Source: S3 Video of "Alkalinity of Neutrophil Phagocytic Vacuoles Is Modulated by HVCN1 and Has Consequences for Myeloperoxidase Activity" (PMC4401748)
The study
The authors measure pH in single phagocytic vacuoles and in the cytosol of human, wild-type mouse and Hvcn1 knockout mouse neutrophils as they engulf particles, to define what the proton channel HVCN1 does when the NADPH oxidase moves electrons into the vacuole.

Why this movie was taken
It is the knockout case. Neutrophils from the blood of Hvcn1-/- mice sit on coated coverslips at 37°C, and opsonised, heat-killed Candida albicans are added. Both the cytosol and the Candida carry SNARF, a ratiometric pH dye, imaged by confocal microscopy in two emission bands (560-600 nm and above 610 nm). Redder means more alkaline; yellower means less alkaline. Single panel. For time courses the methods give one image per minute for 30-60 min; no clock or scale bar is visible in the frames seen. Candida are about 3 µm across.

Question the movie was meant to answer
In neutrophils without HVCN1, do the pH of engulfed Candida, the pH of the cytoplasm and the size of the vacuoles change over time, and if so how?

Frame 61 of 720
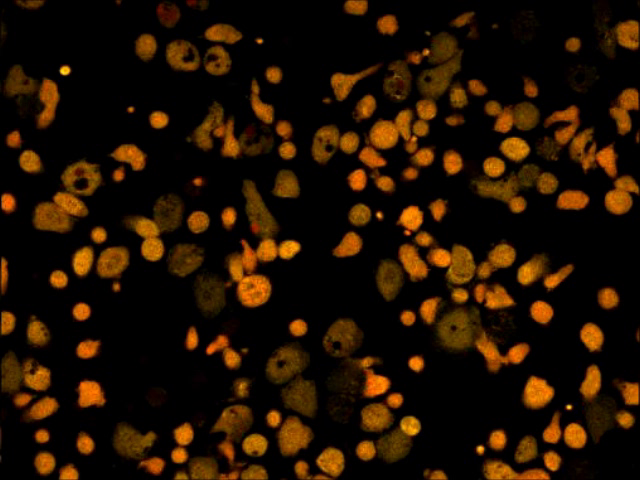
These are mouse blood neutrophils that lack the proton channel HVCN1, meeting opsonised Candida. Normally a neutrophil binds the coated yeast through Fc and complement receptors, wraps it in membrane and fuses granules with the new vacuole. NADPH oxidase then passes electrons from cytosolic NADPH across the vacuole membrane to oxygen, making superoxide. This moves negative charge inward, leaves protons in the cytosol and consumes protons in the vacuole as superoxide dismutates. HVCN1 normally corrects much of this by letting protons follow the electrons. Without it, other ions must carry the compensating charge, so one would predict an alkaline vacuole, an acid cytosol and perhaps osmotic swelling.

Most cells still look at rest or newly attached: they are compact, rounded or polarised, with cytosolic SNARF filling them evenly and no obvious vacuole. Phagocytosis has already begun in a minority, where dye-free cavities interrupt the cytosol and a few hold particles with an alkaline-shifted ratio, probably Candida. Several broad, dim cells, some with cavities, already have a less alkaline cytosol than their compact neighbours. That fits oxidase activity, but spreading, dye loss or differences in cell type could contribute, so one frame cannot establish the cause.

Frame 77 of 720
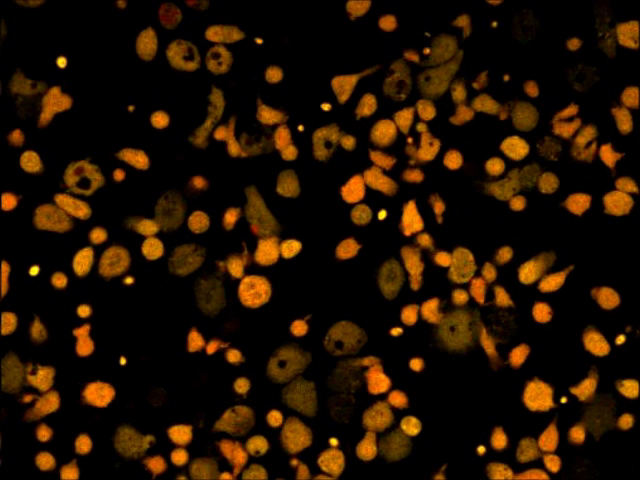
The neutrophils are now meeting their first prey. A few small, bright, oval bodies of yeast size, almost certainly Candida, have appeared in the gaps between cells, probably by settling onto the coverslip. Most are still free, and their SNARF gives a less alkaline ratio than that of the alkaline-shifted particles inside cells. This is a useful baseline: if a yeast like these shifts after engulfment, the vacuole probably changed its pH.

Many compact neutrophils are crawling, turning from round to wedge-shaped or tailed and shifting among their neighbours. Actin-driven protrusion at the front and myosin contraction at the rear probably power this search, perhaps guided by complement fragments or signals from other cells. Their cytosolic ratio has barely changed, so there is no widespread acidification yet.

The broad, dim cells mostly stayed put, with similar cavities and ratios. Since they looked this way before most yeast appeared, my earlier link to phagocytosis and oxidase activity is weaker; some may be pre-existing vacuolated or damaged cells.

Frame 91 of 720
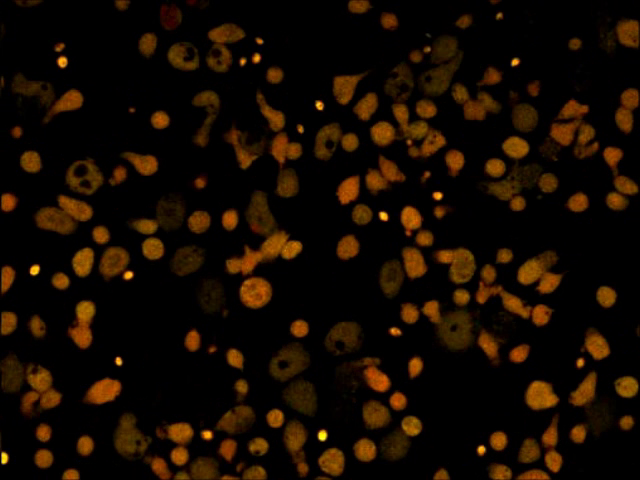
The compact neutrophils are still searching more than eating. Between these frames many turn from rounded or wedge-shaped to tailed, or the reverse, and change neighbours, as expected if actin protrusion and rear contraction keep being re-aimed. A few press against one another or against a dim, cavity-bearing cell, but contact alone does not show recruitment. More yeast have arrived, and several stay free even close to a neutrophil: one bright Candida sits beside a round cell that makes no visible move to take it. Proximity is clearly not enough; the cell probably has to touch the opsonised surface and engage its receptors.

In one broad, dim cell the cavities look larger or more numerous, and its alkaline-shifted particle is no longer evident. Vacuole swelling could explain this, but so could a focus shift or dye loss.

Cells and yeast dim together, so this is probably not a cytosolic pH response. Some free yeast also look more alkaline-shifted than before, making my extracellular baseline less uniform than I suggested.

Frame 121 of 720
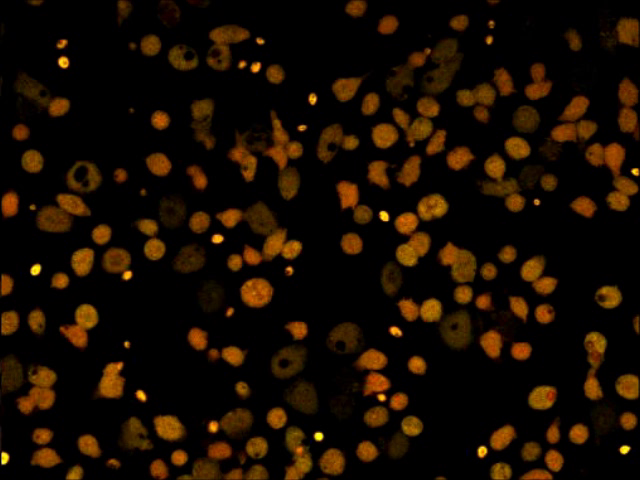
The neutrophils are now moving from searching to eating, and the first hosts are already acidifying. A free Candida lay in a gap until a ruffled neutrophil moved over its position. The yeast is no longer seen outside, and the cell has rounded up with a ring-like outline inside, as expected if it closed a phagocytic cup and relaxed its crawling front. Near the edge of the group, another neutrophil reaches a yeast lying between two cells and now appears to hold a particle.

The clearest pH evidence is a rounded cell that now contains a particle much more alkaline than the free yeast. Its cytosol became clearly less alkaline just before that particle came into view, while most prey-free neighbours kept their ratio. The ruffled captor's cytosol falls in the same way. This fits the oxidase consuming vacuolar protons and leaving protons in the cytosol without HVCN1 to move them. Cytosol changing visibly first could mean that the new vacuole lay above or below this plane, or that its own shift was not yet readable.

A nearby neutrophil has gained a cavity beside a bright particle, possibly a swelling vacuole, and its cytosol is also less alkaline than before. Some yeast remain untouched beside cells.

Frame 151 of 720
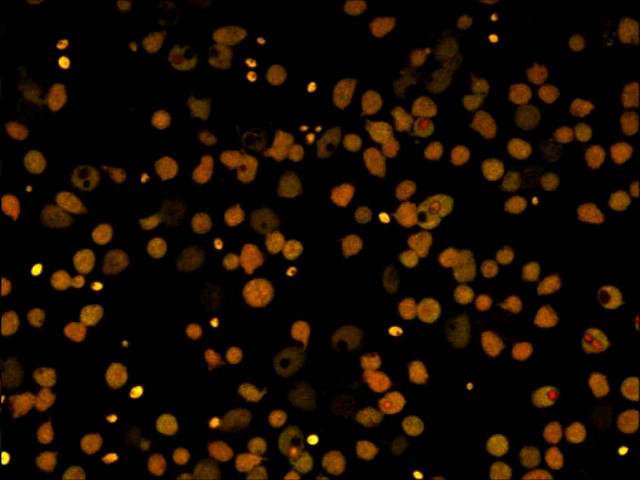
Engulfed Candida are now becoming alkaline in several neutrophils whose cytosol has turned less alkaline. A large neutrophil with only mottled contents develops an alkaline particle, then an enlarging dye-free cavity, within clearly less alkaline cytosol. Neighbours without visible prey mostly keep their ratio, so dye fading alone is unlikely. This strengthens the reading that the oxidase consumes vacuolar protons and leaves protons in a cytosol that lacks HVCN1.

One meal shows the opposite visible order from the rounded cell I described earlier. A free yeast touching a compact neutrophil disappears from outside, and a more alkaline particle appears within, while the cytosol still resembles its neighbours'. Here the vacuole responds first, with cytosolic buffering perhaps delaying the other side; the order may depend on the cell and on how much of the vacuole lies in this plane.

Another cell has rounded up around two alkaline particles. In a neutrophil near the edge of the group, a cavity widens around a dim particle, consistent with ions carrying compensating charge and drawing in water, although a focus shift could contribute.

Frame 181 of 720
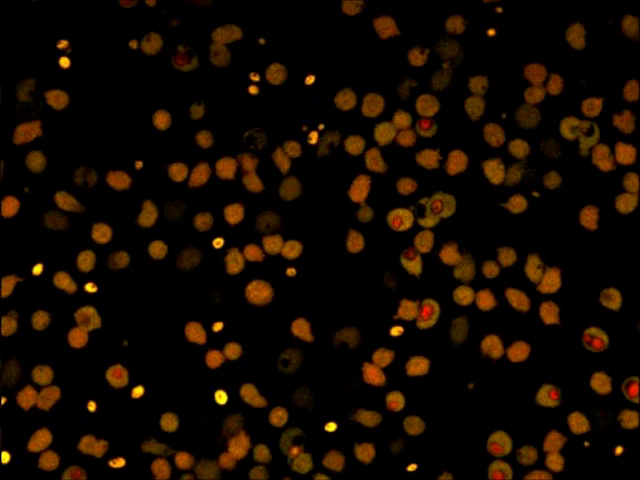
Phagocytosis and the oxidase response are now spreading through the group, and one neutrophil shows the sequence clearly. It takes in the free Candida beside it, and the yeast already reads alkaline inside while much of the cytosol still resembles that of its neighbours. The cell then rounds up and its cytosol becomes less alkaline. In this cell the vacuolar response is visible first, as expected if protons left behind by electron export gradually overwhelm the cytosolic buffers. Nearby free yeast keep their less alkaline ratio, so the shift depends on being inside a cell.

Several other neutrophils gain alkaline particles or show existing ones shifting further. Some already had a less alkaline cytosol before a particle was visible, perhaps because their prey lay out of focus.

The widened cavity I linked to osmotic swelling near the edge of the group shrinks and disappears from this plane, so that example no longer supports sustained swelling. Many broad, dim cells fade further without gaining alkaline prey, fitting dye loss or damage better than active killing.

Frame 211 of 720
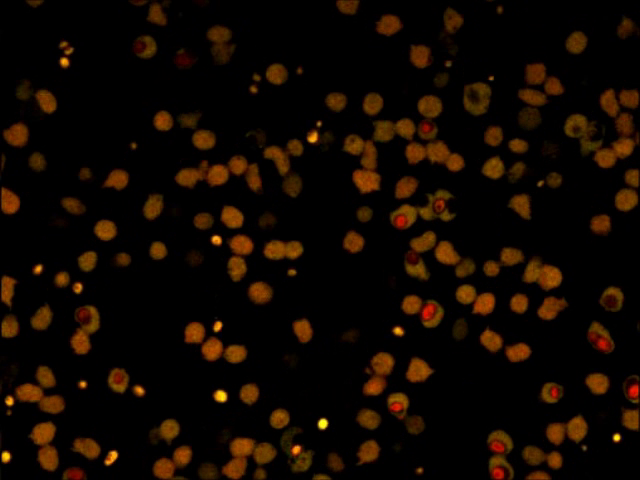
The engulfed Candida are becoming more alkaline, and their vacuoles are now emerging as compartments larger than the yeast. In one neutrophil, a faint particle becomes strongly alkaline as the surrounding cytosol turns less alkaline. Another shows only small cavities at first, then an alkaline particle in a less alkaline cytosol. Neighbours without visible prey and most free yeast show no matching shift, so the paired response still points to oxidase activity without HVCN1 to carry protons out of the cytosol.

In several cells, a round, dim, alkaline-shifted zone now surrounds the yeast and pushes the cytosol aside. This is probably vacuolar fluid containing some released SNARF, although out-of-focus yeast could contribute. It supports swelling better than my earlier example: ions compensating the electron charge would draw in water.

One cell with an alkaline particle loses most of its cytosolic signal, perhaps by leaking dye or leaving focus. Meanwhile, many neutrophils keep crawling without visible prey.

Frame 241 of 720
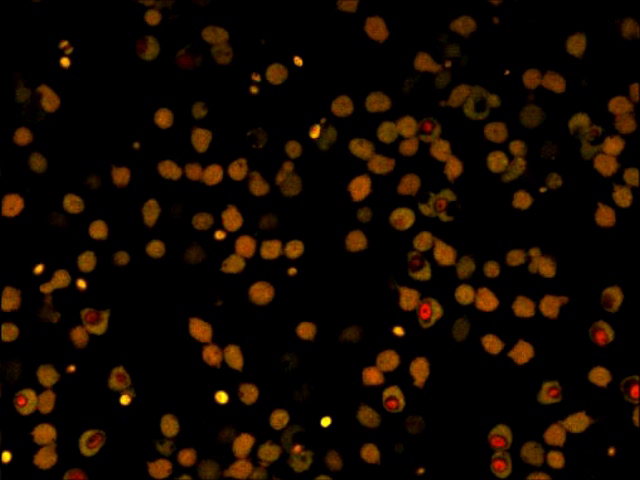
Two neutrophils now show how quickly the oxidase response follows capture. At the edge of the group, one takes up a yeast that at first still has the less alkaline ratio of free Candida. Soon the yeast reads strongly alkaline and the host's cytosol less alkaline than its neighbours'. A second neutrophil crawls to a free yeast, engulfs it and soon shows the same pair of changes. Superoxide dismutation probably consumes vacuolar protons while NADPH oxidation leaves protons in the cytosol. The two shifts appear almost together here, so the delay I attributed to cytosolic buffering is short or varies between cells.

A third yeast touches a neutrophil that already holds alkaline prey, yet stays less alkaline, so contact alone is not enough.

Dim fluid zones around some engulfed yeast are more distinct, consistent with swelling. One alkaline particle fades abruptly while its host's cytosol changes little, more likely a focus change than renewed acidification.

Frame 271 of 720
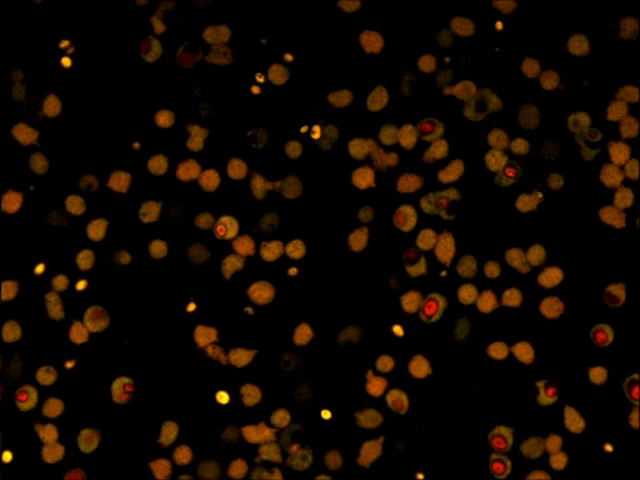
Capture now leads quickly to vacuolar alkalinisation in several neutrophils. The yeast I described as less alkaline while touching a neutrophil with alkaline prey is taken in by that cell and then shifts too, so the change follows internalisation, not contact. Another neutrophil engulfs a neighbouring free yeast and rounds up; the yeast is already alkaline and the cytosol less alkaline than in most neighbours. Free yeast elsewhere keep their ratio. Sealing the vacuole probably confines the oxidase's proton consumption to a small volume. In a third, dim cell, a newly visible particle also turns strongly alkaline, but its cytosol was less alkaline beforehand, so prey capture cannot explain all of that cytosolic difference.

Some vacuoles now look roomier: dim, alkaline-shifted space surrounds yeast or squeezes the cytosol into a crescent, consistent with compensating ions drawing in water. A few other alkaline particles blur or fade, probably through focus drift. One early feeder near the edge of the group is different: its alkaline-shifted vacuole stays in view while its acidified cytosol climbs back past the ratio of prey-free neighbours. Its cytosol therefore seems to be recovering, perhaps because acid extrusion now outpaces the protons left by the oxidase.

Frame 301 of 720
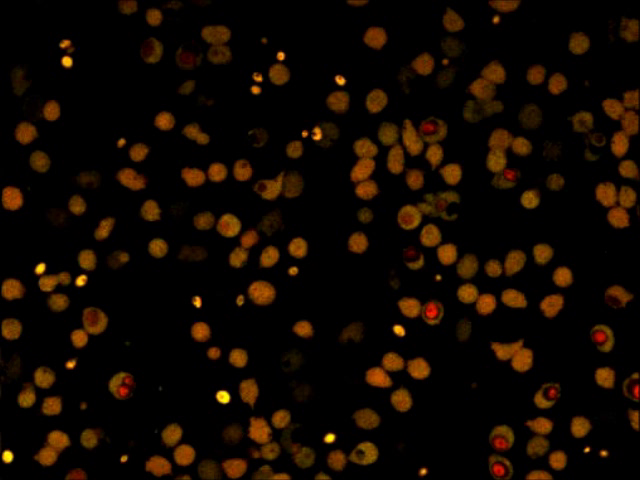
The oxidase response is still starting in new neutrophils while established vacuoles stay alkaline. One neutrophil pressed against a small bright particle, probably a yeast partly in view, rounds up as the particle vanishes from outside. Its cytosol becomes less alkaline than its neighbours', with only a faint alkaline-shifted patch inside. The vacuole probably lies mostly above or below this plane, so cytosolic acidification can be seen without obvious prey. A ruffled neutrophil near a free yeast also rounds and acidifies, then shows a small cavity, but I cannot confirm its meal. Two others gain dim, alkaline-shifted inclusions.

Several older Candida keep their strongly alkaline ratio, so whatever maintains it has not faded. Around one, the host's cytosol is now a thin rim, and another's crescent has thinned. This fits roomy vacuoles, although both cell profiles also shrink, so growth is not proven.

Elsewhere, some alkaline particles disappear, leaving focus change and vacuolar recovery unresolved. In the early feeder near the edge, though, the cytosol stays more alkaline than in nearly all prey-free cells beside a vacuole that is still visible, so its cytosolic recovery looks real.

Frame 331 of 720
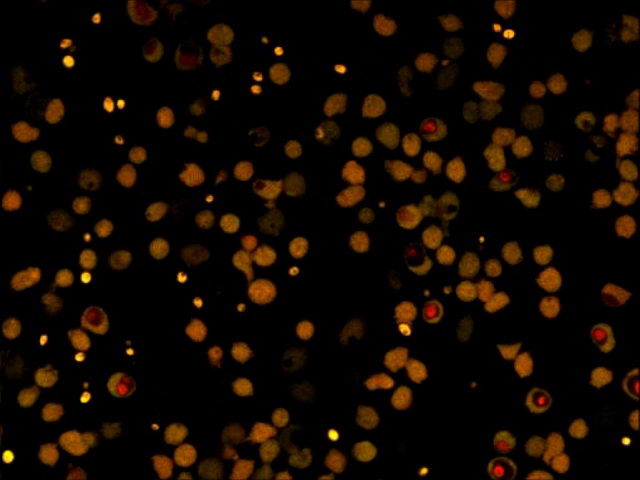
The response is now mainly maturing inside neutrophils that have already fed: their vacuoles are becoming larger and the Candida stay strongly alkaline. One large neutrophil's faint inclusion becomes steadily more alkaline and widens, leaving a narrower rim of cytosol. In another, the yeast goes from the cell's edge to the middle of a clear, round compartment whose section is nearly twice what it was around frame 181, although the cell's own profile has hardly changed; image-to-image scatter shows that focal plane contributes. A third cell's cavity expands around its yeast and pushes the cytosol into a crescent. Together these make the swelling evidence stronger, probably because ions carrying the charge in place of HVCN1 bring water with them.

Capture is less certain. More free yeast have settled, still less alkaline, and one keeps that ratio while a neutrophil presses against it. Two yeast beside another neutrophil vanish without alkaline prey appearing, so they may have drifted away. The ruffled cell that rounded and acidified loses its small cavity but keeps its less alkaline cytosol, so its meal remains unconfirmed. The early feeder near the edge still has a cytosol more alkaline than its prey-free neighbours.

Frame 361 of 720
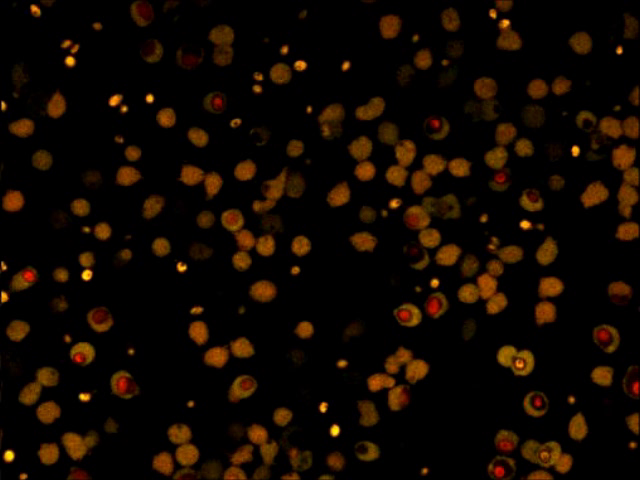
A fresh wave of phagocytosis has started the oxidase in many neutrophils. The neutrophil I left pressed against a less alkaline yeast has eaten it: it rounds up, its cytosol becomes less alkaline while its inclusion is still faint, and then a strongly alkaline Candida appears inside. Another newly enclosed yeast still reads close to free Candida in a host whose cytosol already looks less alkaline, and shifts shortly afterwards. The vacuole is therefore not always first to change visibly. Residual protons, slow dye response or partial focus could mask its early alkalinisation while protons left by NADPH oxidation already load the cytosol.

Two recent-looking meals remain less alkaline inside similarly acidified hosts, probably at this early stage, although the yeast could lie over the cells. Conversely, one neutrophil has an alkaline inclusion but little cytosolic shift. A dim cell takes up a neighbouring yeast that turns strongly alkaline, so not all dim cells are inactive, as I had leaned towards. Older vacuoles stay alkaline, some with broader contents.

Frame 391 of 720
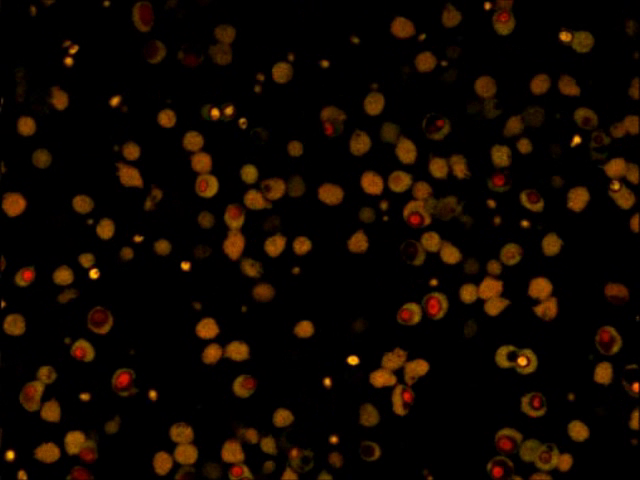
The oxidase response keeps recruiting neutrophils, but one established vacuole loses its alkaline state as its host reaches a second meal. At the top of the group, a neutrophil touching free Candida takes one up; the yeast soon reads strongly alkaline and the host cytosol less alkaline. Several other neutrophils gain or strengthen alkaline inclusions, and some yeast now sit in wider dim spaces, consistent with continued swelling.

Another host acidifies while its yeast stays bright and less alkaline at its edge. The oxidase may already be working on an unsealed cup, where outside fluid would buffer the pH.

Of the two less alkaline meals I called early, one has begun to shift within an opening cavity. The other has not, so it may be unsealed or lie over its host.

A dim host that held strongly alkaline prey pushes out a lobe, and now shows two bright, less alkaline yeast, one in its body and one in the lobe. Reopening of the first vacuole while the cell engulfs another yeast could have exposed both to the medium, but a swapped yeast remains possible. Meanwhile, in mid-group, the cytosol of an older host rises above that of its prey-free neighbours while its yeast stays strongly alkaline, joining the early feeder near the edge.

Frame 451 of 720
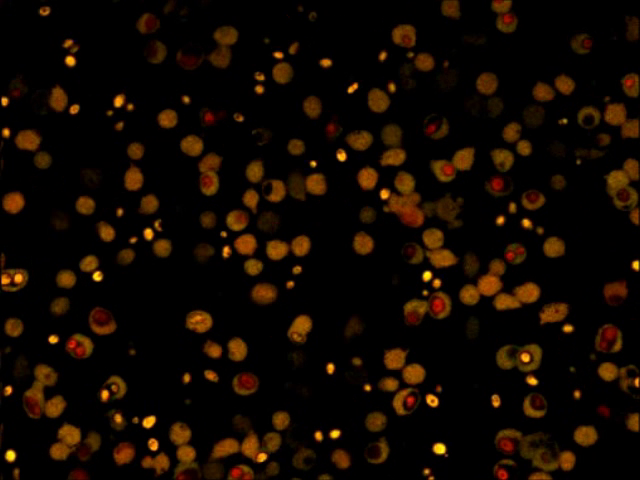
The neutrophils that fed early are now reversing their cytosolic acidification, while the oxidase response keeps reaching new cells. In the early feeder near the edge, the older mid-group host and a large vacuolated host, the cytosol rises above that of prey-free neighbours, although their vacuoles remain alkaline. Whole cell bodies shift, so focus alone cannot explain it. Probably acid extrusion outlasts a slowing oxidase, or alkaline vacuolar fluid leaks inward.

In mid-group, a rounded neutrophil grows a tail, reaches a free yeast and encloses it within a ring-like outline. The yeast still reads like free Candida and the cytosol like its neighbours'. The less alkaline yeast at the edge of an acidified neutrophil has turned alkaline inside, supporting my unsealed-cup idea. The pair of cells around a bright yeast never shifts it, so that vacuole may not be sealed.

The host with two less alkaline yeast soon shows both strongly alkaline, as expected if its vacuoles resealed.

Two more hosts switch abruptly from alkaline prey to bright, less alkaline yeast. In one, the vacuole first stretches and becomes ragged; the alkaline fluid is then gone, leaving a dye-free cavity that opens at the cell edge, which fits release of its contents. Another vacuolated host becomes diffuse and ragged, suggesting breakdown.

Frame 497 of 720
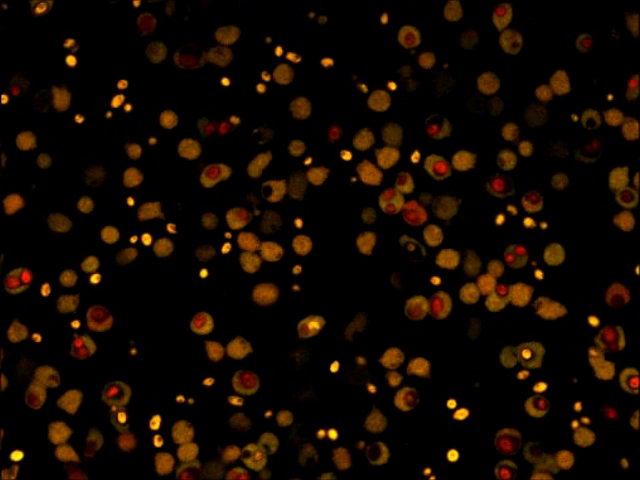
Vacuolar alkalinisation is now starting, or resuming, around several yeast already inside neutrophils. In a host at the group's edge, two bright, less alkaline Candida both become strongly alkaline. The host whose vacuole stretched, opened and lost its alkaline fluid closes its rim of cytosol around its prey, and the yeast turns strongly alkaline again; a yeast in a cavity near the opposite edge also shifts. Oxidase activity in a newly sealed or resealed vacuole probably consumes the protons. Temporary opening now explains that host better than permanent rupture.

In a neutrophil cluster, a round cell elongates and its cytosol becomes mottled and less alkaline, then it rounds up around alkaline prey. As protons left behind by NADPH oxidation could explain that order, the first meal may have been out of focus. Another neutrophil now has less alkaline cytosol around yeast that has not shifted, and the pair around unshifted prey is unchanged.

The older mid-group host goes the other way: its whole cytosol becomes strongly alkaline-shifted, far beyond any prey-free cell, while its vacuole stays alkaline. Its proton load has not merely been corrected but overshot.

One vacuolated host stretches toward a bright yeast, then leaves only a faint crescent around a ring. Breakdown is possible, but so is a focus change.

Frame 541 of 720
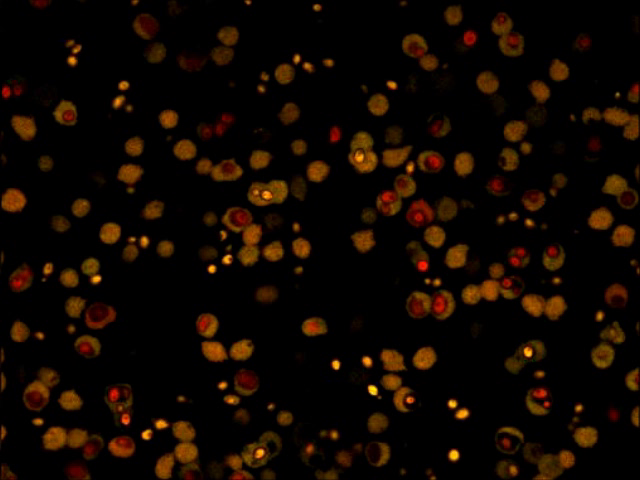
Yeast already held by neutrophils are now crossing into the alkaline state, as expected once oxidase activity in a sealed vacuole outpaces proton supply. In mid-group, a host's bright Candida first keeps its less alkaline ratio, then becomes strongly alkaline; another unshifted yeast follows in the two-yeast host near the edge. A neutrophil beside a free yeast soon holds alkaline prey in a less alkaline cytosol, and a formerly prey-free neighbour gains an alkaline particle in a cavity.

By contrast, the pair around unshifted prey is unchanged, and two more pairs now hold bright yeast between them without a shift. Two neutrophils competing for one meal probably leave the cup open, letting medium buffer it, although these captures are recent.

The host reduced to a faint crescent now has strongly alkaline yeast and a dim, less alkaline cytosol. It had been reaching for a bright free yeast, so a second meal has probably been taken in, and breakdown is less likely.

Several older hosts continue to overshoot. The mid-group host's cytosol is even more alkaline-shifted, and the large vacuolated host's follows. A formerly acidified neutrophil beside a row of free yeast has also recovered past its resting ratio with its prey still alkaline. Elsewhere, one roomy vacuole abruptly loses most of its alkaline signal, through focus or reopening.

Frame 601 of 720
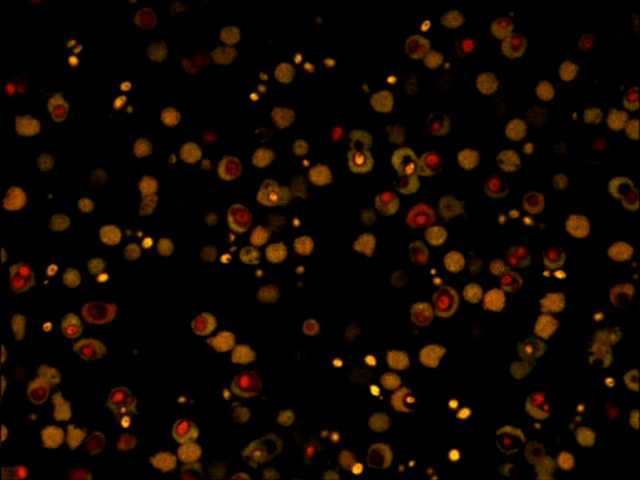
Shared meals are now separating oxidase activation from vacuolar alkalinisation. In mid-group, a tailed neutrophil reaches a free yeast beside another neutrophil, and both close around it. Both cytosols become less alkaline and cavities open, yet the yeast barely shifts. This supports the open-cup idea: oxidase assembled on membrane facing the yeast would leave protons in both cells, while outside medium buffers the gap. I cannot see whether the cup is sealed. Two other shared yeast dim without turning alkaline, more likely from focus or dye loss than a pH change.

A single captor does the opposite. Near the edge of the group, a prey-free neutrophil beside two yeast soon holds strongly alkaline prey within a less alkaline rim. Another cell also gains alkaline prey. Yeast settling against a vacuolated host stay less alkaline than its meal.

Older meals are entering a late phase. The mid-group host keeps a strongly alkaline cytosol, and its Candida now begins to read less alkaline. Near the bottom, another older host's yeast reappears bright and less alkaline within its cavity as its cytosol turns more alkaline than before. Perhaps the oxidase is failing or the vacuole membrane is letting ions equilibrate. Several other vacuoles remain roomy and alkaline.

